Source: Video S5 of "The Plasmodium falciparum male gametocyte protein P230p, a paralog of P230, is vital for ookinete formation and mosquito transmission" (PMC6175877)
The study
The authors disrupted the p230p gene in the human malaria parasite P. falciparum (NF54) with CRISPR/Cas9, inserting a GFP cassette, and compared the sexual and mosquito stages of the mutants with wild type.

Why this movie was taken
It is one of six videos (S1-S6) of live cultures in which gametocytes were activated with fetal calf serum. Activated male gametocytes can exflagellate, that is, form motile male gametes. An exflagellation centre is a dense cluster of red blood cells around one or more exflagellating males. The caption does not name the line; from the file order it is probably a P230p-lacking mutant, but this is unsure. Single panel, light microscopy, no fluorescence. For the matching figure, live preparations were examined in a Bürker cell chamber 10-20 min after activation. No clock or scale bar is shown; the frame interval is not given. The dark cross-shaped mark is not explained.

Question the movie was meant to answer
Do activated male gametocytes exflagellate here, and how do they and the surrounding red blood cells behave towards each other?

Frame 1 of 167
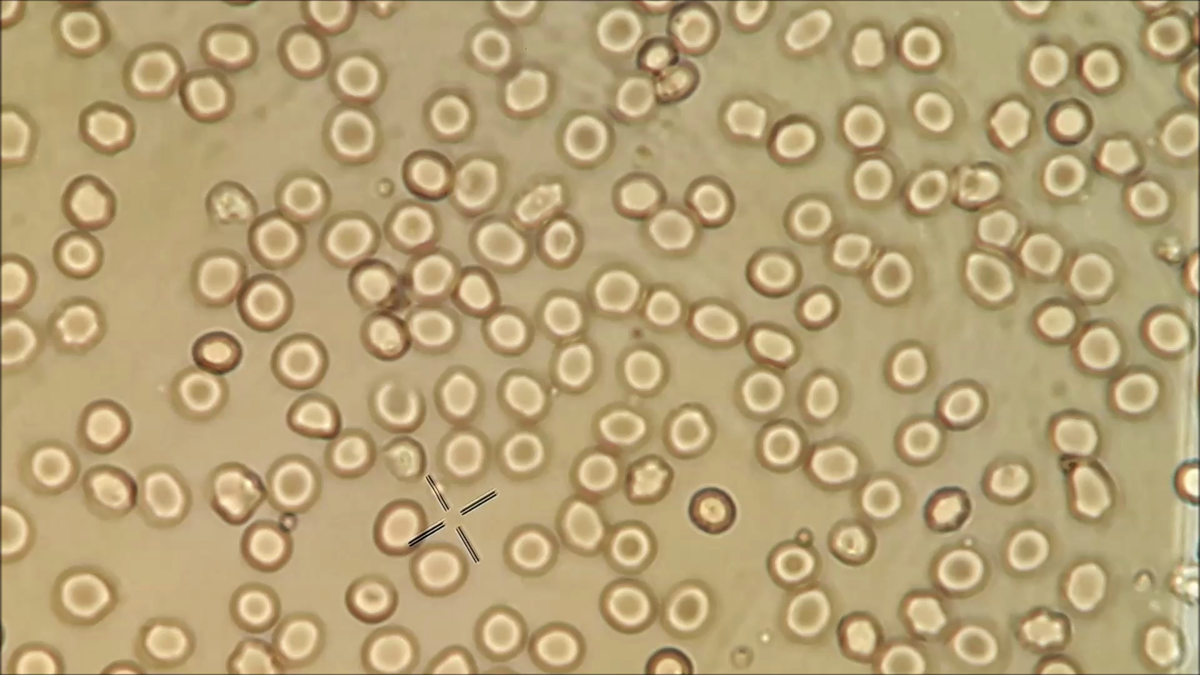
Most of the cells here are human red blood cells, host to *P. falciparum*; among them should be mature sexual-stage parasites, the gametocytes. From other work, a temperature drop and mosquito xanthurenic acid, or serum in culture, trigger gametocytes to round up and leave their host cell. Within about 10-20 minutes the male replicates its DNA three times, assembles axonemes in its cytoplasm and releases up to eight flagellated gametes. In wild-type cultures the exflagellating male usually also binds surrounding red cells, gathering them into a dense exflagellation centre. P230p is a 6-cysteine protein expressed in male gametocytes, so the movie can separate two abilities: making beating gametes and holding red cells. If this is the mutant line, which is unsure, it tests whether binding needs P230p.

At this moment the red cells are mostly dispersed, many still pale-centred discs and some angular or crenated, with no dense rosette. Neighbours touch in pairs and short chains, which crowding alone could explain. One loose group left of centre encloses dark material, possibly parasite pigment (haemozoin) and thus a candidate male; a few pale, granular round bodies could be emerged parasites or lysed cells. A still frame cannot show flagellar beating, so exflagellation remains undetermined.

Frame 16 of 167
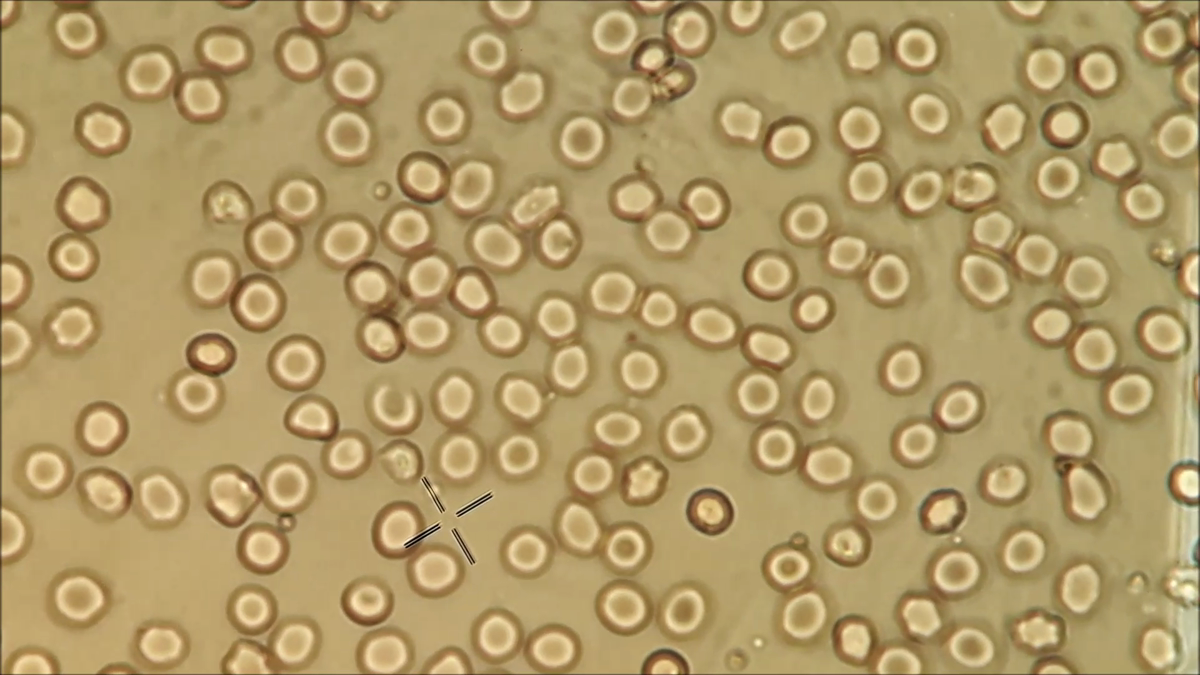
The red cells are not being gathered into a rosette over this interval. Pairs and chains keep the same members, including the row of touching cells near the right edge, and no cell is visibly drawn in from a distance. The slight common shift includes the cross mark, so it is image drift rather than flow or cell migration.

Two places are worth following. In the loose group left of centre, the dark material, which lay beside the upper cell, now sits mostly between the upper and lower cells, while those cells have barely moved. A rounded male turning or starting to beat there could redistribute pigment and nudge its neighbours this way. In the open medium just below the small cluster of darker cells at the top, a body roughly half as wide as a red cell changes from a small dark spot to a ring and then to a pale body with a dark crescent. Tiny bright specks shift between it and the cluster. A crescent of haemozoin at one side of a residual body could look like this, but so could a particle tumbling through focus.

No flagellum is resolved, so both remain candidates for exflagellation, and nearby red cells show no sign of becoming more tightly bound to either.

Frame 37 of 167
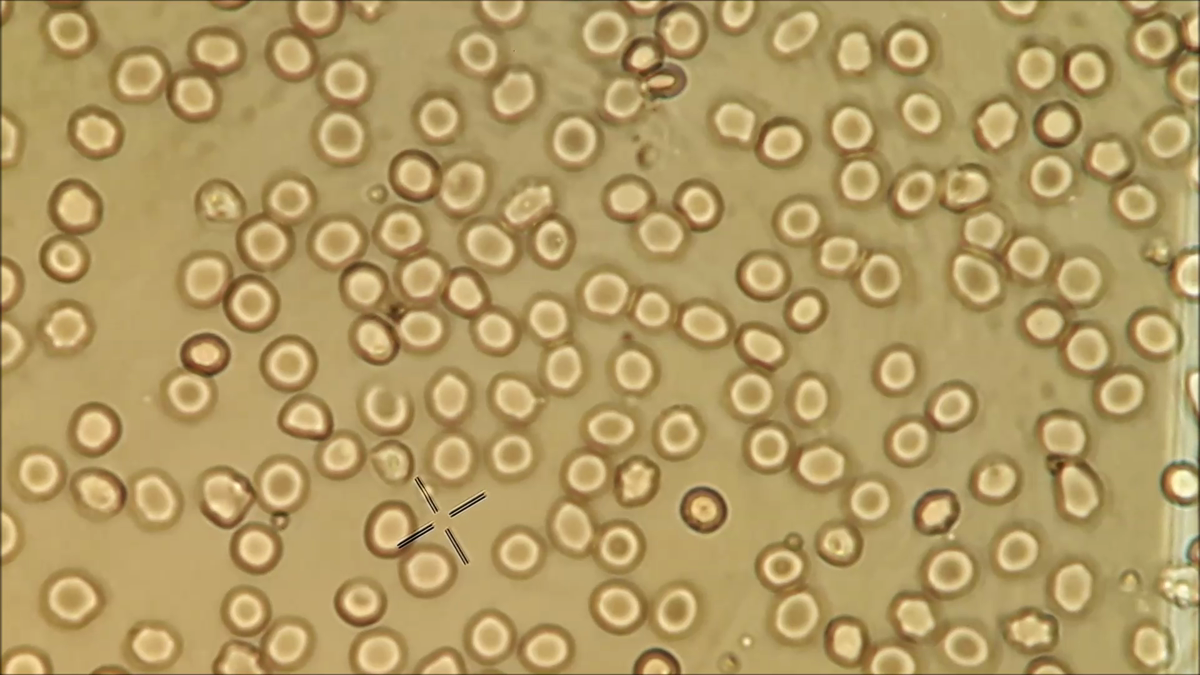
Force in this culture now looks local rather than bulk. At the top of the field, in the small cluster of darker cells, the lower dark cell goes from a tilted, folded-looking profile to a narrower, flatter one, as a disc does when it tips toward its edge, while the larger red cells around it hold their places. Just below it, the small body with the dark crescent keeps turning: the crescent shifts around its rim, and a separate dark bead stays between it and the cluster. In the loose group left of centre, the dark material has moved again, into the gap between the red cells, which are barely displaced.

Local motion beside still neighbours fits beating male gametes tugging at a pigmented residual body and weakens bulk flow as the cause. Passive tumbling of a small particle or loosely attached cell remains possible, since no flagellum is clearly resolved, so both sites are candidates for exflagellation.

Neither site recruits red cells. Elsewhere, including the touching rows on the right, contacts persist with little change beyond the common drift. If males are beating here, they have not yet gathered or tightly bound their neighbours, though this short interval cannot show that they are unable to.

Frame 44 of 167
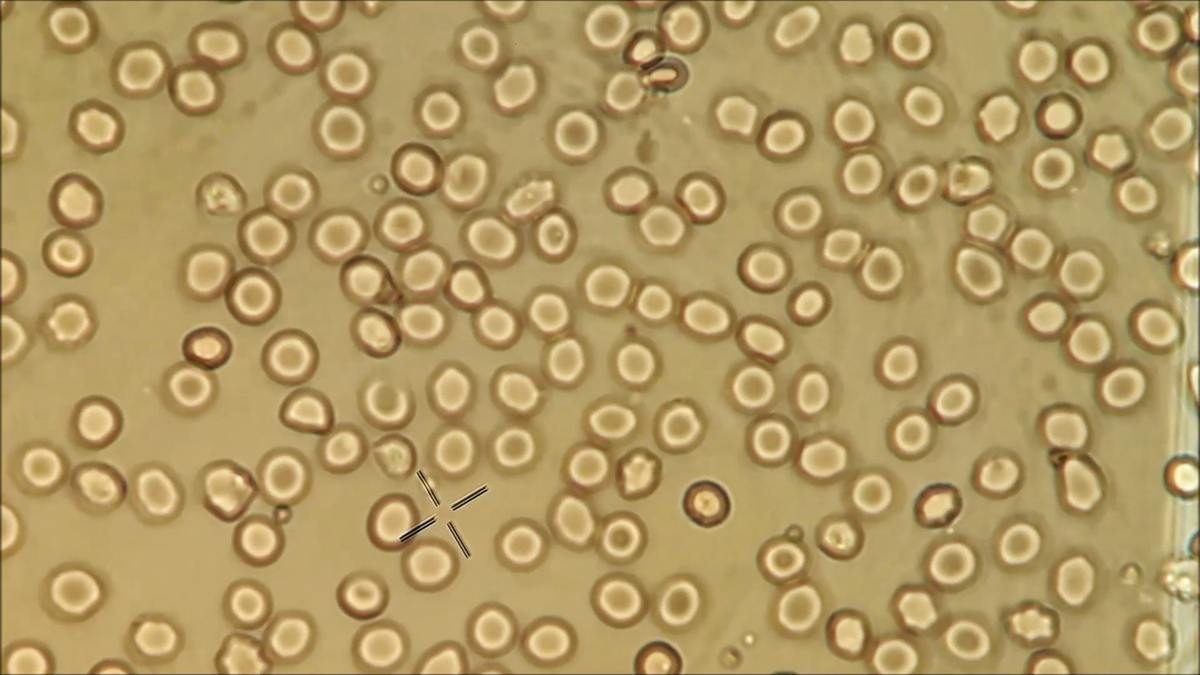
The body between the red cells left of centre now behaves more like an active parasite than passive debris. Its dark material starts as a compact knot in the gap, blurs and spreads across it, then ends as a streak along the inner side of the upper-left red cell. It changes form repeatedly while the red cells around it stay almost fixed, so focus drift or flow is a poor explanation. A rounded male whose gametes are beating, dragging its haemozoin about, would probably look like this. I still cannot follow a free flagellum, so exflagellation is likely here but not proven.

The neighbouring red cells are not pulled closer, and none joins from outside. They border the moving body without visibly clustering around it, which suggests motility with little effective binding so far.

Below the upper cluster, the second small body becomes livelier although the flattened dark cell above it changes only slightly. Its crescent gives way to a dark, elongated form with a short projection toward the cluster. Such a change in outline supports a second beating male, whose gametes would be pulling on its residual body, although an irregular particle turning over could also look drawn out.

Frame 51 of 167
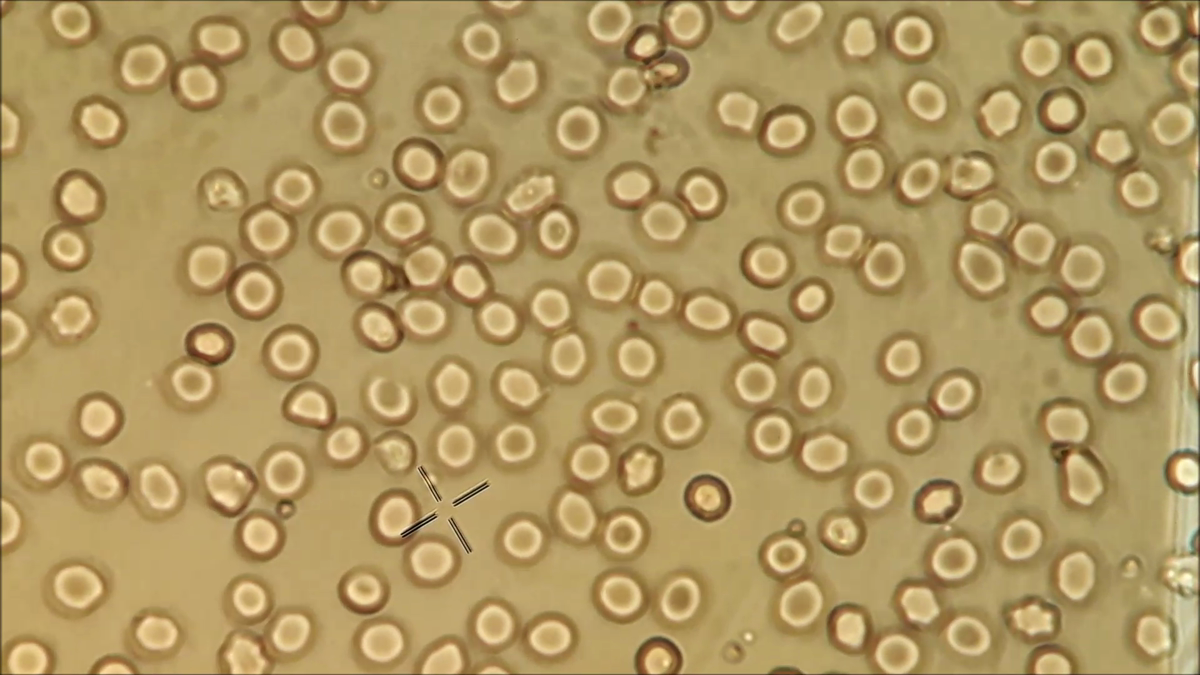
The suspected male left of centre is still active, and so is the site at the upper cluster. In the left group, the dark material that lay as a streak along the inner side of the upper-left red cell has become a compact knot in the gap between the two upper cells. The lower-left cell shifts only slightly beyond the common drift. Repeated spreading and re-gathering in one small gap fits a parasite body being pulled about by its own gametes, though no flagellum is resolved.

In the upper cluster, the lower dark cell turns from a flat, slit-like profile back to a fuller, mottled one while its neighbours hold their places. The small body below it changes shape from frame to frame, from an elongated oval to a hooked outline with a short side projection, and it has begun to shift sideways through the open medium. Rapid reshaping beside still red cells fits a second male, and its gametes might also be rocking the dark cell, although a loosely tethered disc and a tumbling particle remain possible.

Neither site recruits red cells. The rows on the right keep the same members and only drift with the field, so motility still comes without visible clustering.

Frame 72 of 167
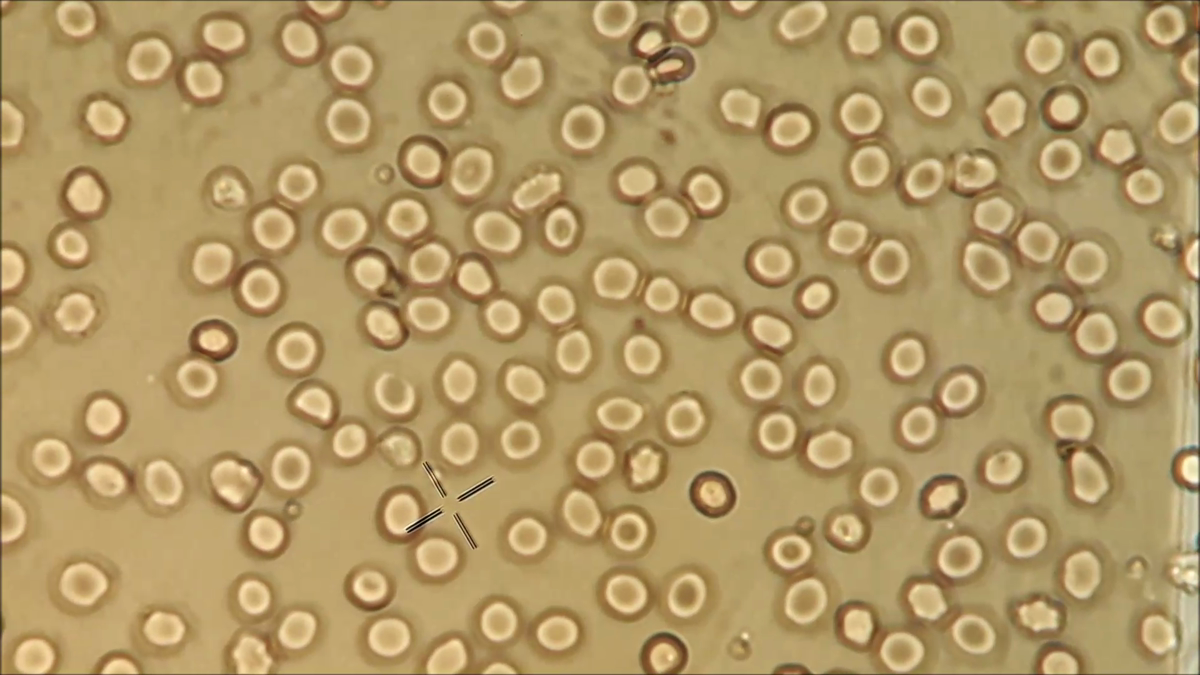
Two bodies now work without pause. The suspected male left of centre stays confined to the gap between the red cells: its dark material loosens from the compact knot, shifts down toward the lower-left cell as a drawn-out streak, then returns to lie against the inner side of the upper-left cell. This back-and-forth fits gametes beating while still attached to the residual body and tugging its haemozoin around; passive debris would be less likely to keep reversing beside such still neighbours. The upper-right cell of the group briefly shows a darker centre before brightening again, perhaps because it is pushed and tilted, though a slight focus change could do the same.

Below the upper cluster, the second small body moves sideways by about a third of a red-cell width and darkens into a compact wedge, while a dark bead repeatedly appears, shifts and fades between it and the cluster. The bead could be part of a gamete crossing the focal plane, but no continuous flagellum is visible. The lower dark cell above tips back from its mottled, fuller face to a narrow profile with a bright bar. Together these strengthen the case for a second active male.

The red cells bordering both sites keep their spacing, and none joins, so sustained motility still brings no visible clustering.

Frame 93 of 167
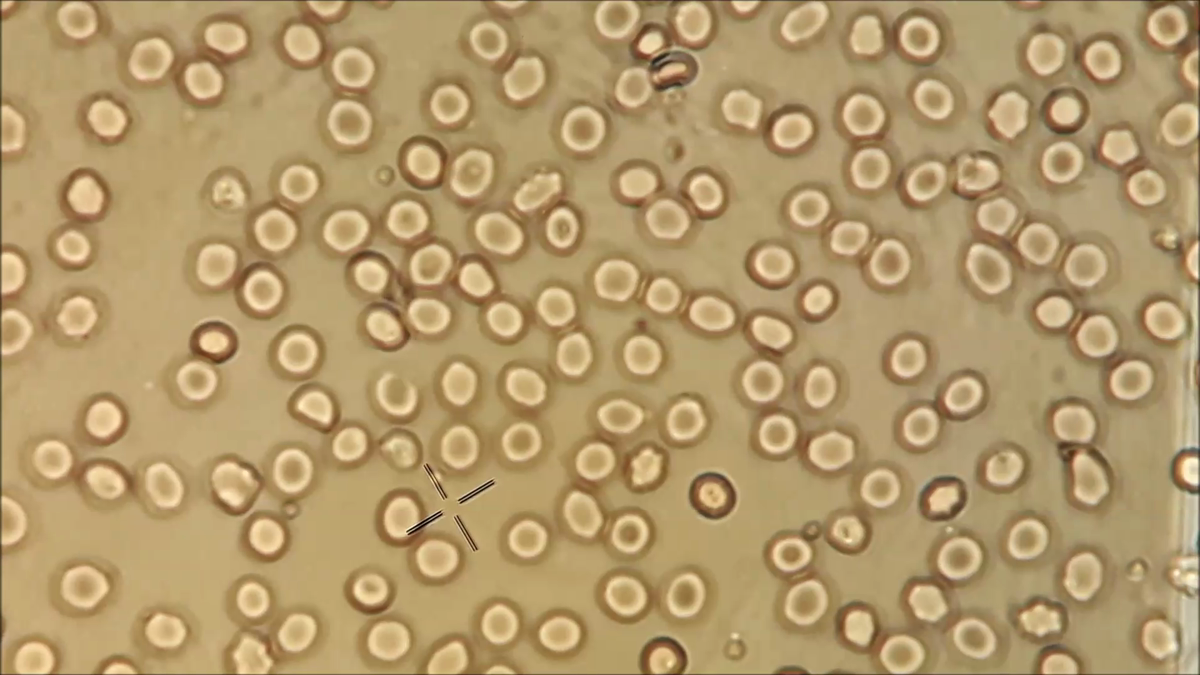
The suspected male left of centre is still active, with its movement confined to the same small gap. Its dark material leaves the inner side of the upper-left red cell, gathers into a knot between the upper and lower cells, then thins into a fainter upright streak. The four bordering red cells move little beyond the common drift. This fits gametes still tethered to the residual body and tugging on it, though no flagellum is resolved and none is seen swimming free.

The second small body, below the upper cluster, is now at least as lively. Its dark part flips between wedge, comma and ring-like forms from one frame to the next, and beads keep appearing and vanishing between it and the cluster, while the body itself barely travels. Fast jerking in place is what attached, beating gametes would cause, and drift or settling would not. The lower dark cell above it keeps tilting, its bright bar giving way to a banded face with a dark arc.

By contrast, the dark material wedged between two touching red cells near the right edge barely changes form, which suggests that focus or drift alone does not explain either active body.

Neither active site gains red cells, and the chains keep their members. Continued motility without clustering is what weak red-cell binding would look like, but without a wild-type comparison here this remains an inference.

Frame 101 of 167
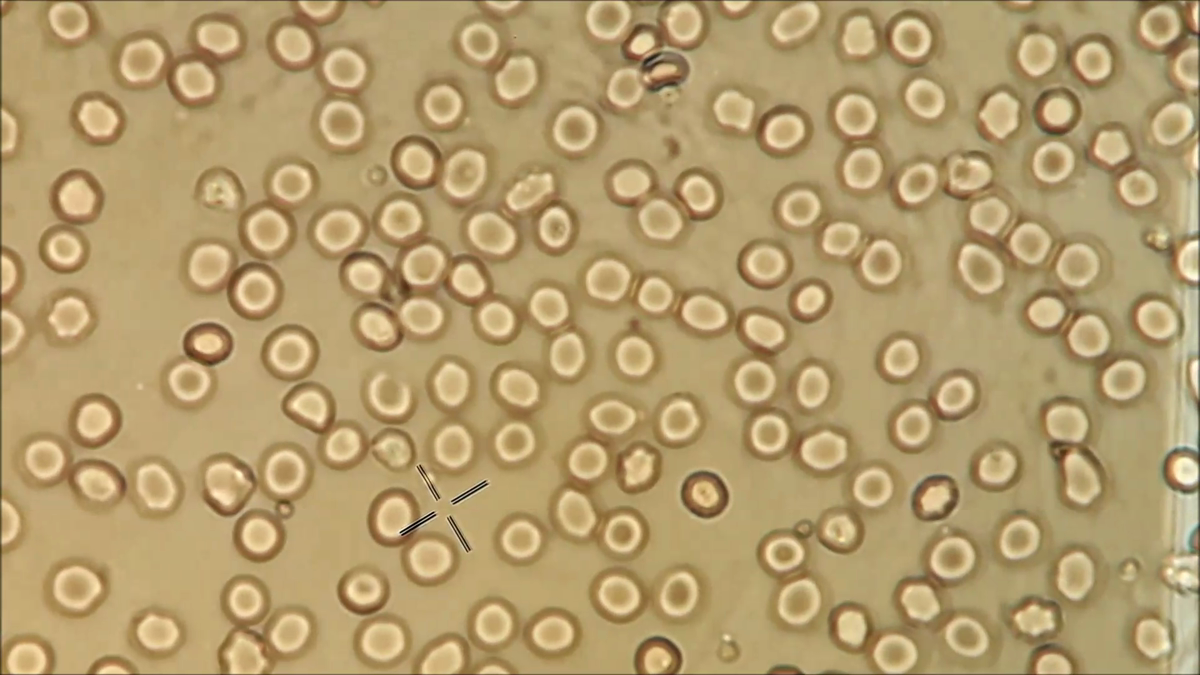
The suspected male left of centre is still working in the same gap. Its dark material, a faint upright streak at the start, is denser and more compact between the upper and lower red cells by the end. The bordering cells keep their spacing apart from the common drift. This is one more small reshaping in the series, consistent with gametes tugging on a residual body that still holds its haemozoin, but no flagellum or free-swimming gamete is resolved.

Below the upper cluster, the second small body keeps jerking in place, its dark part turning between comma-like and oblique forms from frame to frame. The lower dark cell above changes from a banded face to one with a dark upper cap and a bright lower bar. It is probably still rocking, whether pushed by gametes of a second male or tumbling on a loose contact.

The red-cell chains on the right shift together and keep every member and contact, so these look like passive adhesions rather than pulling by gametes. Neither active site gains a cell. The interval adds persistence to the pattern of motility without clustering, but does not identify its cause.

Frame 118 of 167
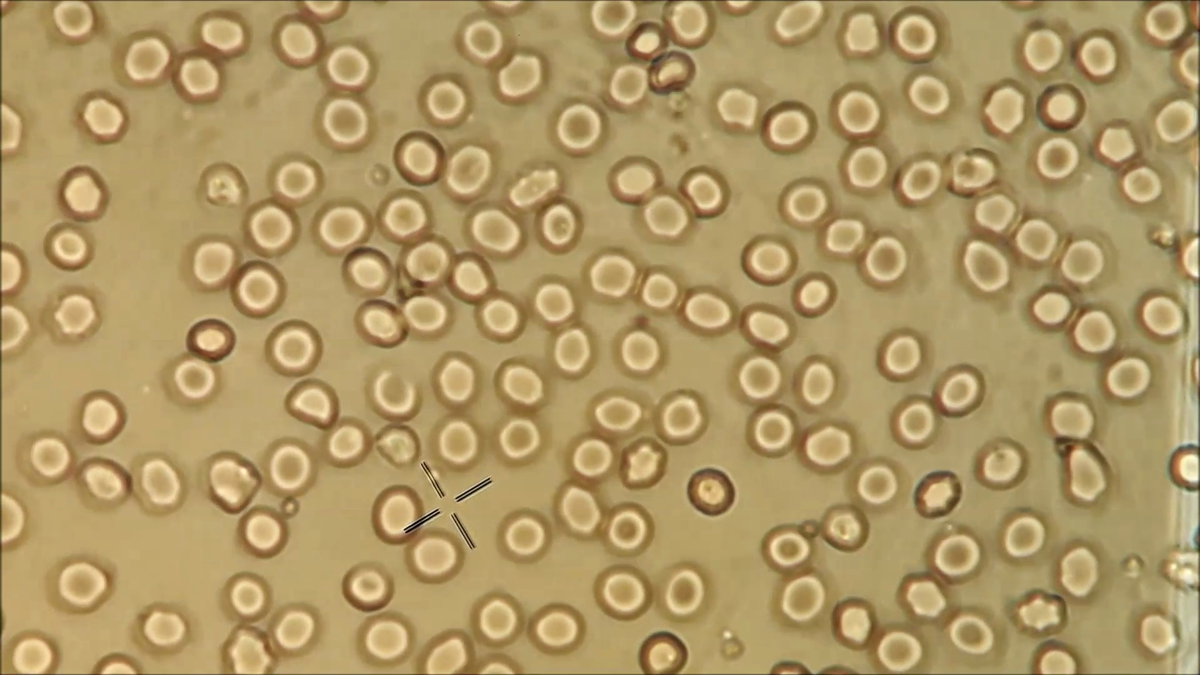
The suspected male left of centre is still active, and its body has shifted within the gap. Its dark material, first compact between the upper and lower cells, now lies under the lower edge of the upper-right cell, whose face looks darker and more uneven. Around frame 111 a faint curved outline briefly lies over that cell's lower-left side, so the parasite is probably partly overlapping it, though a slight tilt could add to the look. The bordering cells keep their spacing, so the force seems enough to move the parasite's own body but not to drag red cells along. No flagellum or free gamete is resolved.

The site at the upper cluster quietens. The small body below it holds its dark comma form with much less frame-to-frame change than before, as if its gametes were beating less, had slipped out of focus or had detached; none is seen leaving. The lower dark cell turns from its capped, barred profile to a rounder, ring-like face, while its neighbours stay in place.

The chains on the right keep every contact and move only with the whole field. Neither site gains a red cell, so the likely motility still produces no visible clustering.

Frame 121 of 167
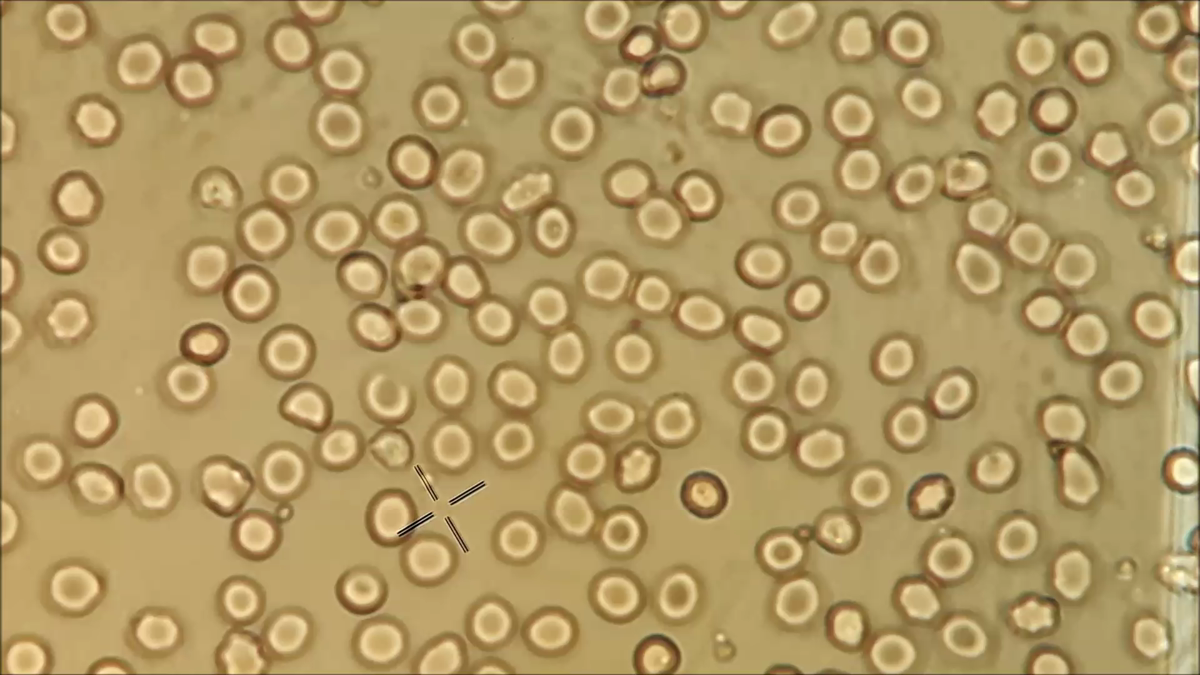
The suspected male left of centre is still moving its own body without moving its neighbours. Over these few frames, the streaky dark material at the lower-left edge of the upper-right red cell draws together beneath that cell's lower rim, while the bordering cells keep their spacing apart from the shared drift. That a small change shows up even in so short an interval fits a residual body being jostled quickly by attached gametes, although no flagellum is resolved and a slight tilt of the overlying cell could contribute.

In the upper cluster, the lower dark cell changes its inner shading only slightly, which adds little evidence for a second male.

The chains on the right shift as a unit with the whole field and keep their contacts, so they show no sign of gamete-driven pulling. No red cell joins either site; the interval is too short to say more about binding.

